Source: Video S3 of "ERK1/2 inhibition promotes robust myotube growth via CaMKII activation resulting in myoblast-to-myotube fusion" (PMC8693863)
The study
The authors treat early-passage primary myoblasts, isolated from mouse leg (gastrocnemius) muscle, with SCH772984, a selective ERK1/2 inhibitor ("ERKi"; 1 µM in the paper's standard assays), and ask what role ERK1/2 signalling has in muscle cell differentiation and cell-cell fusion.

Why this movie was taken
It is part of the live-imaging description of cultured myoblasts after ERKi. The cells carry two genetically encoded reporters: nTnG, which marks nuclei (cyan), and LifeAct-GFP, which reports filamentous actin, shown as a heatmap (dark purple low, through orange, to white-yellow high; colour bar at bottom right). Both panels show the same field: left, fluorescence overlaid on brightfield; right, fluorescence only. There is no untreated control panel. 40× objective, one frame every 5 min. The printed clock (hh:mm) runs from 00:00 to 14:55; imaging began 8 h after ERKi was added, so 00:00 is about 8 h of treatment. Scale bar 10 µm. Arrowheads, where present, were added by the authors.

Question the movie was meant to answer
How do the movement, shape and actin organisation of myoblasts behave over time after ERK1/2 inhibition?

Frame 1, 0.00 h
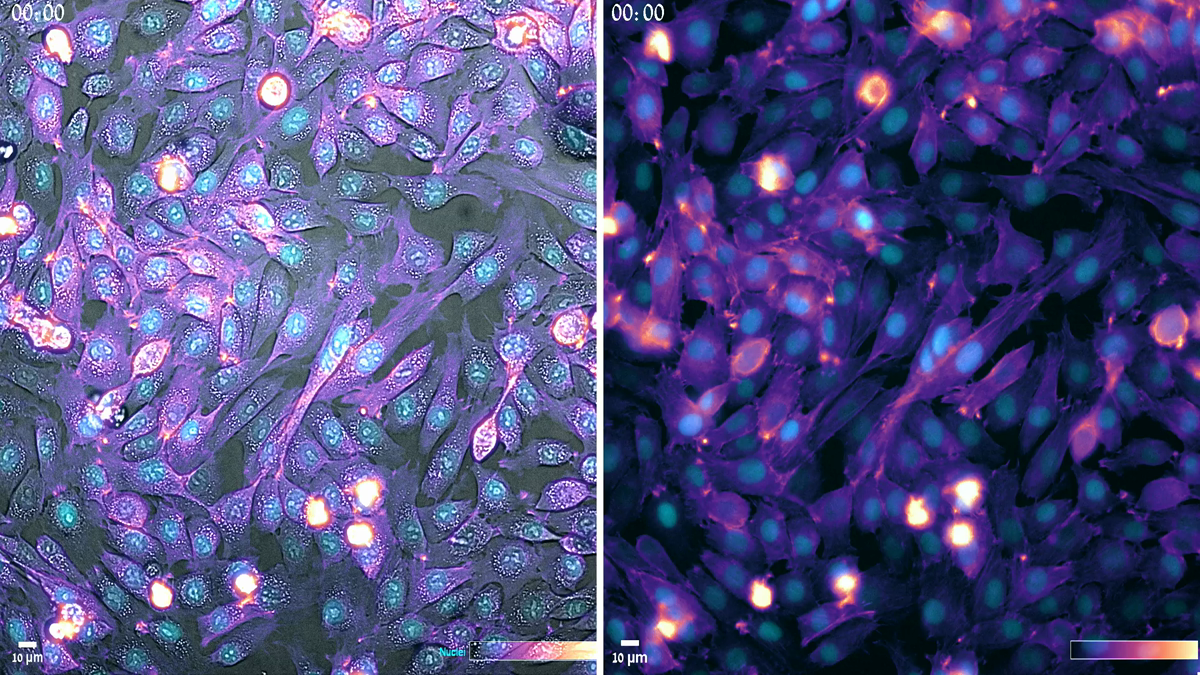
These are primary mouse myoblasts, the progenitors that build and repair skeletal muscle. In other work, growth factors acting through RAS, RAF, MEK and ERK1/2 keep such cells dividing and restrain differentiation. When that drive falls, the cells leave the cell cycle, switch on myogenin, elongate, adhere to one another and fuse into multinucleated myotubes. Fusion needs the membrane proteins Myomaker and Myomixer, plus remodelling of cortical actin at the contact site. Here SCH772984 blocks ERK1/2 directly, and the movie asks how shape, movement and actin then evolve.

After about 8 h of inhibition, the population still looks largely mononucleated. Most cells are spread and adherent, polygonal to spindle-shaped, nearly confluent but with gaps they could still move into. LifeAct is modest in most cell bodies, with fine fibres along elongated cells and hotspots at tips and contacts, probably protrusions or adhesions. Near the centre, three nuclei cluster in a long tapered cell with actin cables along its axis; this may be an early myotube, though overlapping cells could look the same. The scattered rounded cells with intense LifeAct signal could be dividing, loosely attached or dying; their thickness also inflates the signal. Without an untreated panel, none of this can yet be attributed to ERK inhibition.

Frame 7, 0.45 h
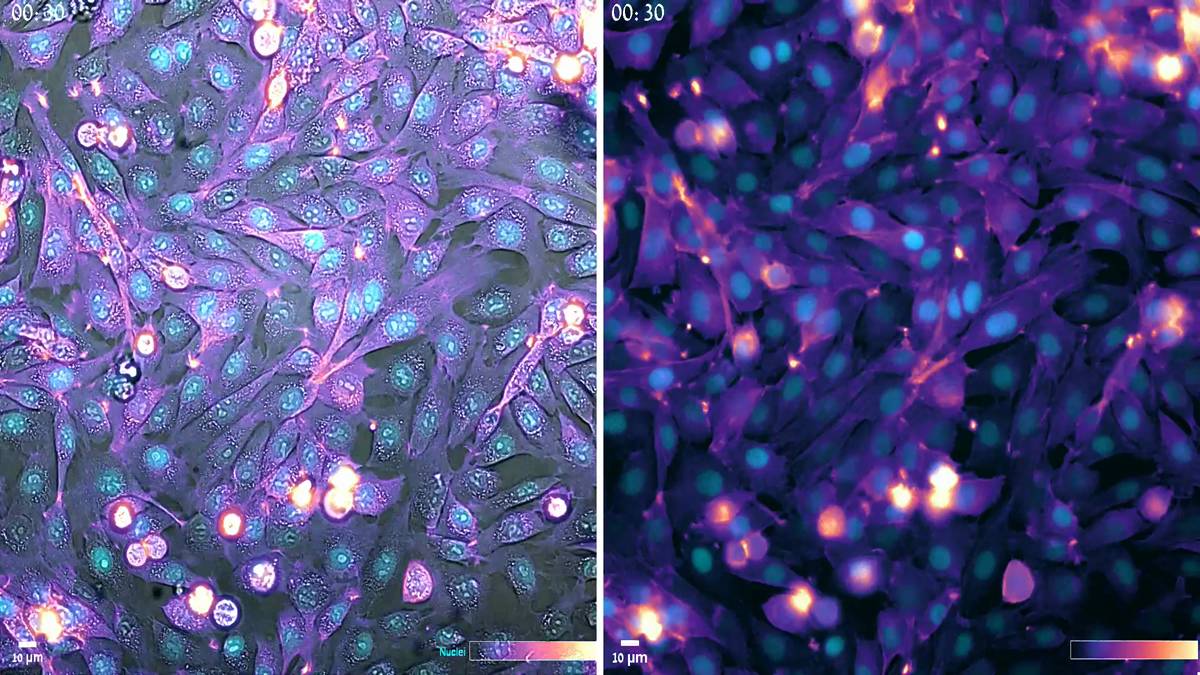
At roughly 8.5 h of inhibition the myoblasts are still highly motile, and several are dividing. One cell near the middle with a strongly labelled nucleus travelled about two nuclear diameters in 30 min. The elongated trinuclear structure advanced along its axis while its long tail shortened into a compact, LifeAct-rich tuft, as expected if actomyosin pulls in the rear once adhesions release. Its third nucleus drew away from the other two, so my early-myotube suggestion is weaker; adjacent cells sliding past each other fit as well.

Several spread cells rounded up within 5–10 min, gaining cortical LifeAct and losing a distinct nuclear nTnG signal. Mitotic entry would do this as the nuclear envelope opens, and at least three rounded cells became abutting doublets: one near the right border by 00:10, already re-spreading by 00:20, one at the upper left by 00:20 and one in the lower part of the field by 00:30. Cells already past the G1 commitment point could finish their cycle without ERK. Detachment or death could explain rounded cells that stayed single and saturated. I see no convincing fusion.

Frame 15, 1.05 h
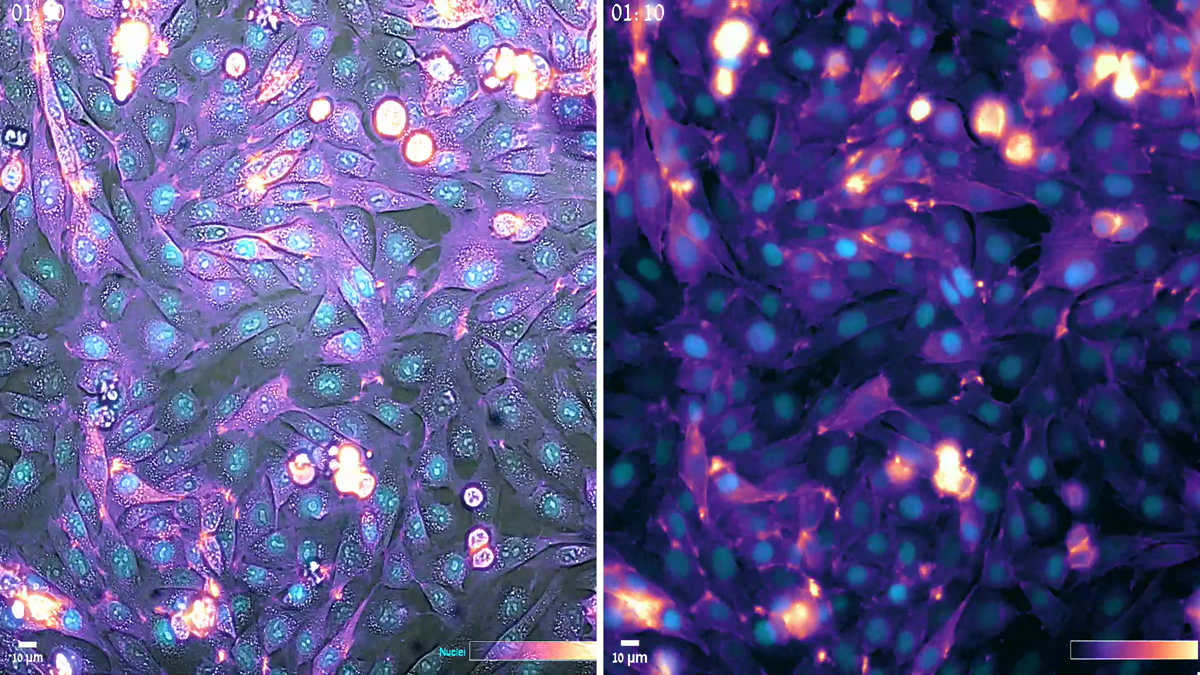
Some myoblasts are finishing division while spread neighbours keep crawling, so by about 9 h of inhibition the culture is not yet fully quiescent. Near the right edge, one cell rounded up, became a doublet within roughly 20 min, and is now re-spreading with a LifeAct-rich band between its halves, as expected for cytokinesis. Below it, other rounded cells also became paired or flattened. This strengthens mitosis as the explanation for part of the rounding; persistently bright clumps and dark granular bodies may instead be dying cells.

The long cell on the left held its thin tail under stretch, then retracted it within about 5 min, leaving a LifeAct-rich rear. That speed suggests stored actomyosin tension released as adhesions gave way.

Near the centre, the strongly labelled nucleus and its neighbour moved in opposite directions and swapped order, so their cells probably glided past each other without fusing. Two parallel nuclei nearby stay together, possibly one binucleate cell or two aligned cells; the third moved farther away.

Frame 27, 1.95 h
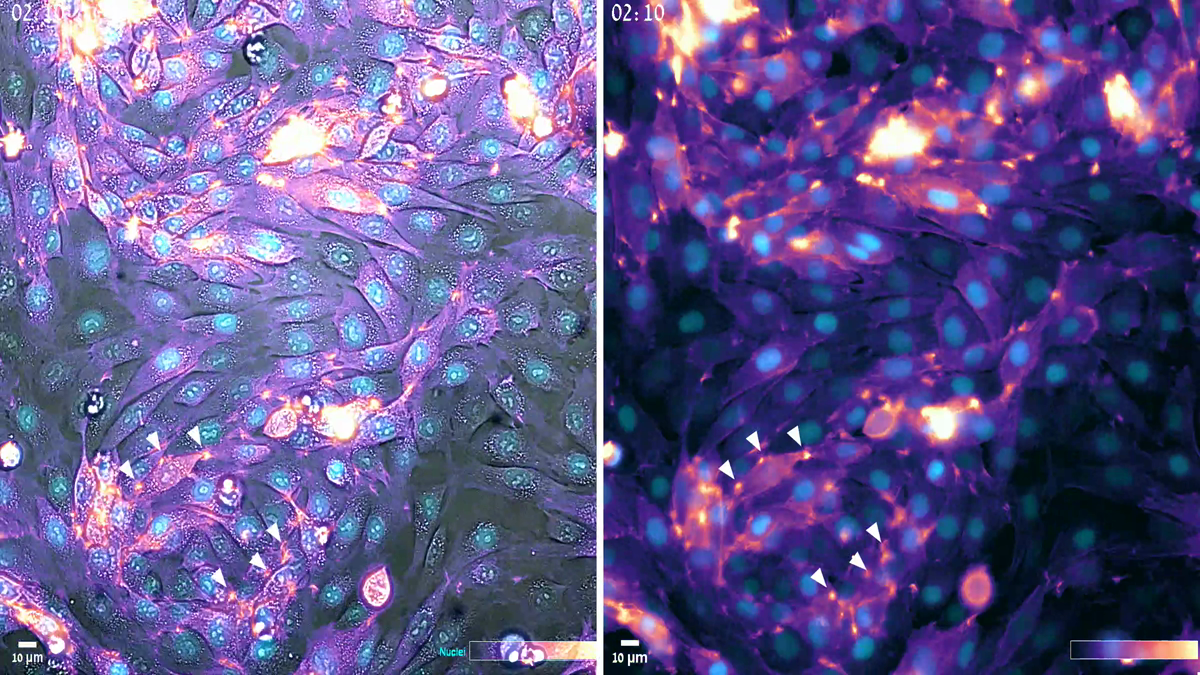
By the printed 02:10, roughly 10 h into inhibition, the myoblasts remain motile and are gathering into LifeAct-rich groups. Cells below the centre line up end to end in a diagonal strand, while flatter, low-LifeAct cells remain to its lower right. This could be early alignment before fusion, but ordinary crowded migration could produce it too.

The parallel nuclei now look more like those of one binucleate cell. Over the hour they turned and travelled together within a shared outline, while the rear stretched into a beaded, LifeAct-rich tail and then retracted. Fusion before imaging or failed cytokinesis could explain this; I did not see it form.

The authors' arrowheads mark actin foci along cell tips and borders, probably protrusions, adhesions or retraction remnants; foci alone do not show fusion. Near the left group, one cell rounded, elongated and re-spread, probably dividing, and new rounded cells have appeared, so cell-cycle exit may still be incomplete.

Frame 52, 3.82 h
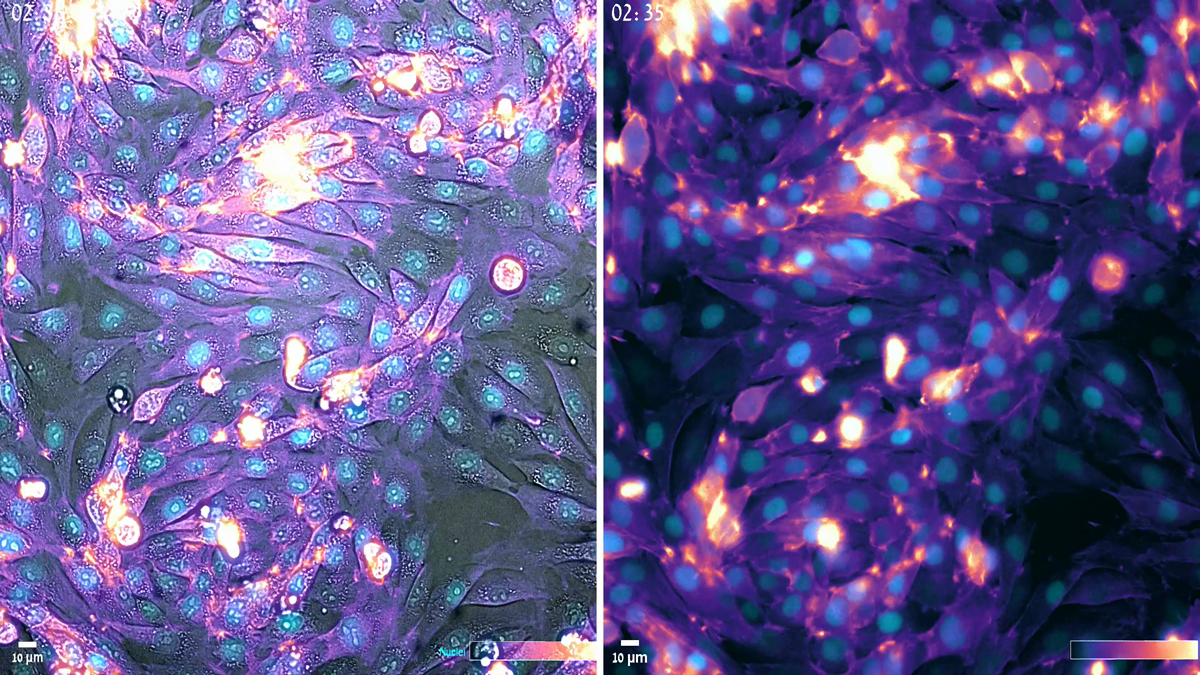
Only 25 min have passed by the printed clock (02:10 was held for the arrowheads), yet the myoblasts are still changing shape quickly about 10.5 h into inhibition. A spread cell on the right and another left of centre rounded up within 20 min and lost a distinct nuclear nTnG signal, probably entering mitosis, so cell-cycle exit still looks incomplete. The very LifeAct-rich compact body that appeared near the centre within 5 min is different: it could be an abruptly contracting cell, or a loose or dying one that drifted in.

The probable binucleate cell kept its two nuclei together as they turned from side-by-side to nearly end-to-end, as expected if they share one elongating cytoplasm. The diagonal strand, however, loosened into a broader cluster, weakening my early-alignment idea. Flat cells drew away at the lower right, leaving a wider gap. LifeAct foci also changed position, fitting short-lived adhesions or protrusions. I see no clear fusion.

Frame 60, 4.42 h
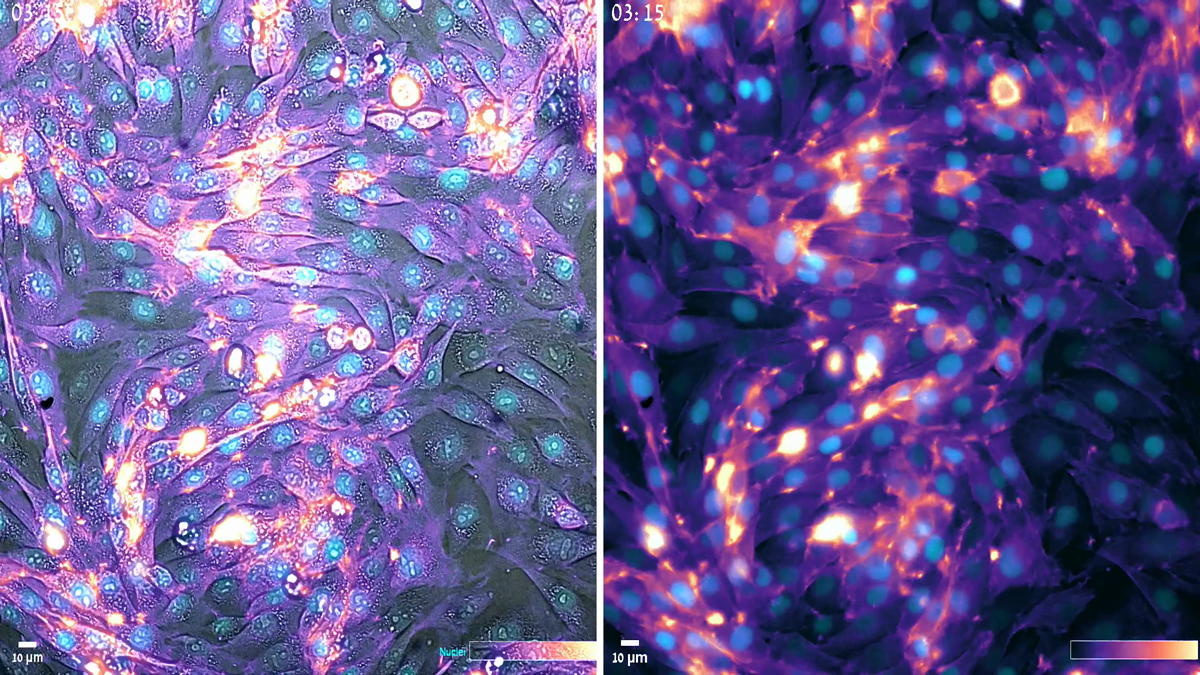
About 11 h into inhibition, the myoblasts are still dividing while their motile neighbours gather into longer actin-rich strands. The cell that had rounded left of centre became two-lobed by 02:50 and then flattened, and the one on the right paired and re-spread over the same period. Near the centre, another rounded up by 03:10 and was a pinched doublet at 03:15, as expected for cytokinesis. These sequences support mitosis, probably in cells already committed to it.

The diagonal strand I described as loosening has drawn out again, with LifeAct along several end-to-end cells. To its left, a broad LifeAct-rich body narrowed into a thin column. The upper cluster also spread into a stretched band. Shared tension and contact guidance could align cells this way; pre-fusion adhesion is possible but unproven.

The compact central body extended a curved LifeAct-rich tail toward the strand, then withdrew it, favouring a contracting, attached cell over debris. A cell has entered the lower-right gap. I see no clear fusion.

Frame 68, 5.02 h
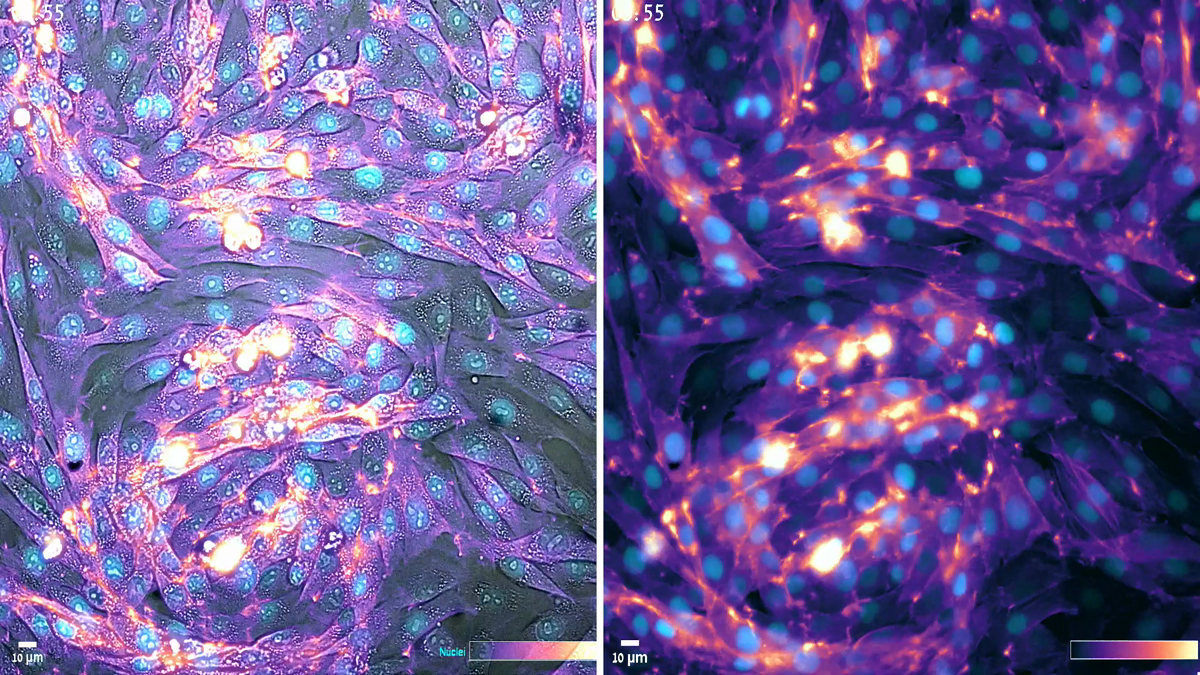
At about 12 h of inhibition, the myoblasts are elongating into shared tracks while still dividing and contracting. Left of the centre, a branched, LifeAct-rich cell dropped its link to the group beside it within about 15 min and became part of a wedge with a broad leading edge and a long tail lying against aligned neighbours. A large nucleus and two smaller, paired ones moved with it, but brightfield shows a dark seam between the large nucleus and the pair, so a binucleate cell probably lies against or beneath the LifeAct-rich one rather than merging with it.

Next to that group, a spindle-shaped cell lost its distinct nuclear signal at 03:40, was round by 03:50 and two-lobed at 03:55 with LifeAct bright between the lobes. Earlier dividing cells here took a similar 15 min from nuclear loss to doublet, so this is most likely another division. Another neighbour contracted within 5 min and stayed compact. The 03:15 doublet flattened, supporting completed cytokinesis.

The left column dispersed as the strands reformed into curved arcs, so alignment remains dynamic, with no clear fusion.

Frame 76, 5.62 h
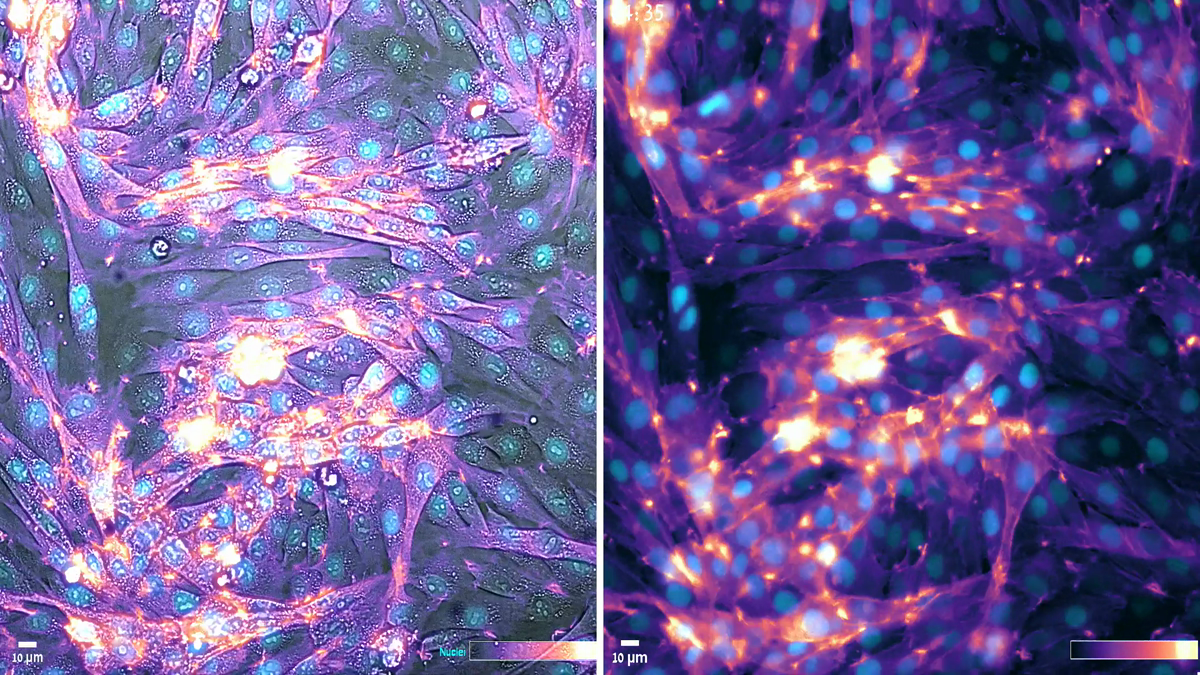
About 12.5 h into inhibition, the myoblasts are pulling into denser, more tightly bundled strands and opening bare gaps between them. In the upper group, the 03:55 doublet below the strand flattened over about 15 min, as expected for daughters re-spreading after division, while LifeAct sharpened into long parallel cables along its neighbours, as if cells share tension along their length. The three compact bodies in the central group drew together into one LifeAct-rich mass over about 25 min. Saturated actin signal hides their borders, so this is clustering or overlap, not evidence of fusion.

The lower compact body kept its form for about 20 min, then shrank to a small focus within 5 min, probably by re-spreading, though detachment is possible.

The wedge at the left came apart by about 04:05. A low-LifeAct cell carrying the two paired nuclei crawled out into the gap as a spindle with a trailing process, while the LifeAct-rich cell kept the large nucleus and drew back. The wedge was therefore two overlapping cells, and the departing one is probably truly binucleate, since its nuclei turned nearly end to end inside one brightfield outline. I did not see it form. I see no clear fusion.

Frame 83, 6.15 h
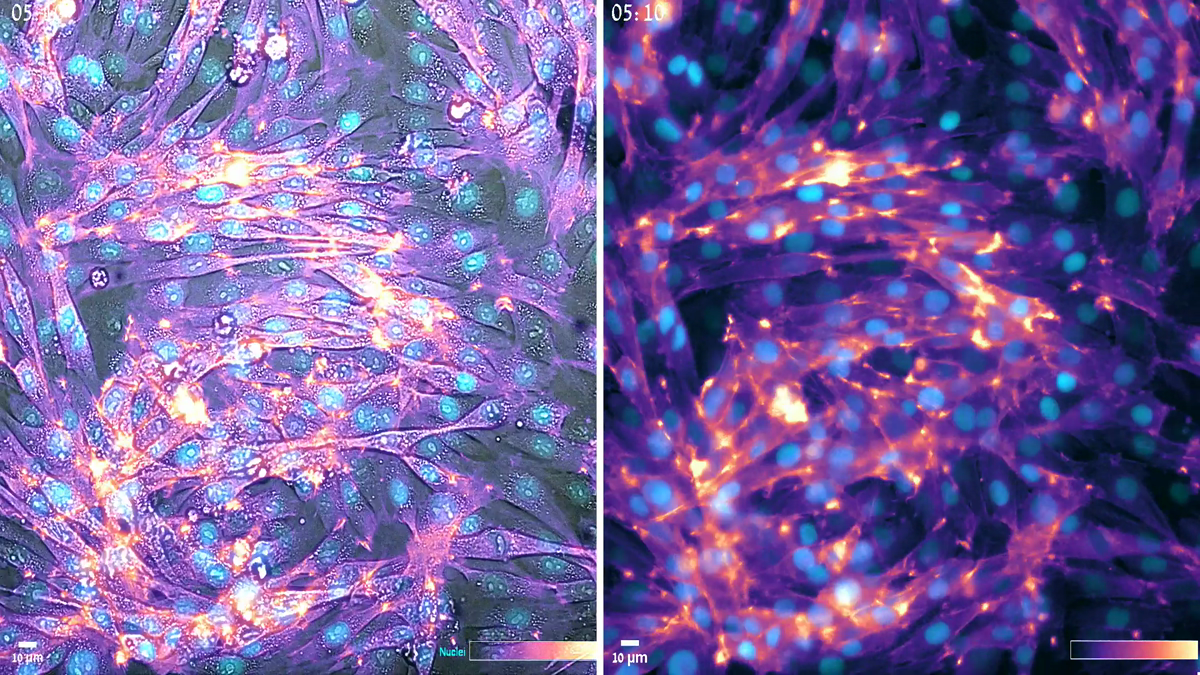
At about 13 h of inhibition, the myoblasts are redistributing tension: compact, contracted cells relax while the separate strands link into one curved, aligned sheet. The large LifeAct-rich mass in the central group shrank over about 10 min and was gone as a compact body by 04:50, leaving separate nuclei among spread cells and small actin foci. That favours temporary contraction and clustering over a syncytium, though I cannot tell whether every cell in it re-spread. The neighbouring mass lower down stayed compact but changed outline.

To the right of the flat cells between the upper and central groups, LifeAct built into a bright curved band joining them, probably as cells pull on shared contacts. The bright column at the upper left largely dispersed, so actin-rich assemblies remain temporary.

The two nuclei in the left spindle kept together as it moved, further supporting a shared cytoplasm, and advancing neighbours narrowed the adjacent gap. Alignment may prepare cells for fusion, but I see no clear fusion or complete division here.

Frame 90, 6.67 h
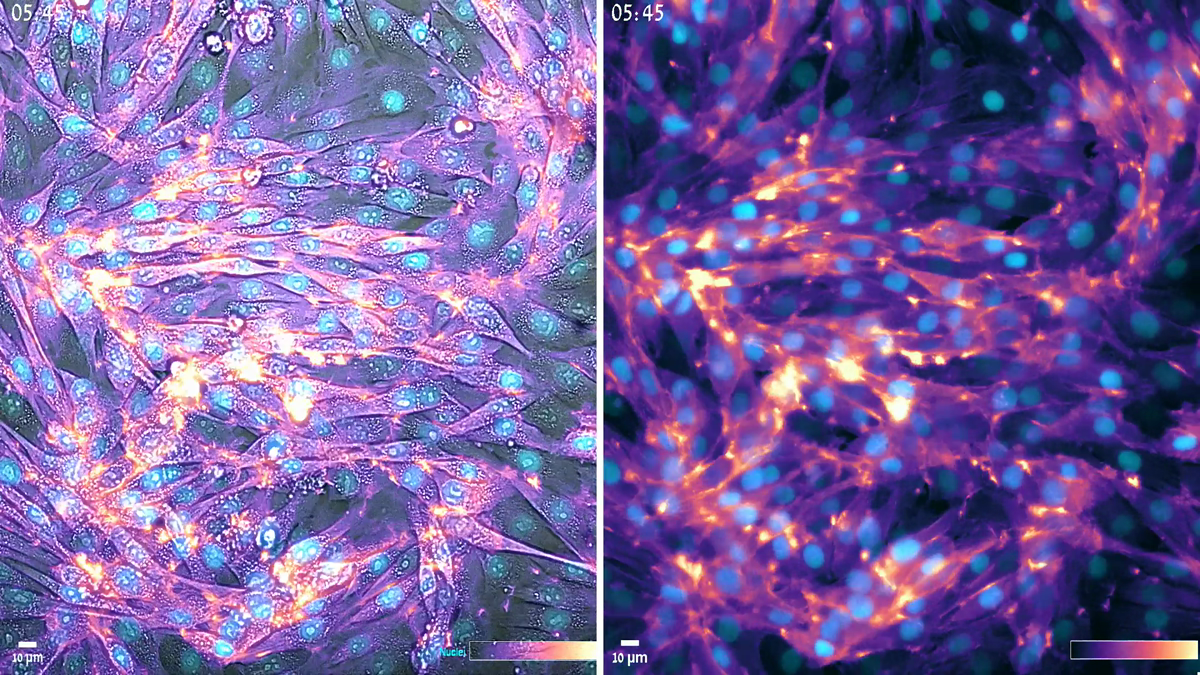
Nearly 14 h into inhibition, the myoblasts are trading a curved arrangement for longer parallel files, while contraction shifts to new sites. The bright band that had joined the upper and central groups condensed into a few foci by 05:20, then faded within about 10 min, so the single curved sheet I described was temporary. The cells there now lie more nearly end to end in the upper strands, probably guided by their neighbours and by tension across contacts.

At the left gap, a ragged, LifeAct-rich edge moved toward the upper strand and gathered into a compact focus by 05:45 as cells narrowed the opening. This fits a retracting process or contracting cell. The left spindle's paired nuclei stayed together until they neared this focus.

In the central group, two more LifeAct-rich bodies formed by 05:30 and persisted beside the original one, while the lower mass stretched into oblique cables. Contraction and re-spreading explain both changes. Nuclei remain crowded, but I see no clear fusion or complete division.

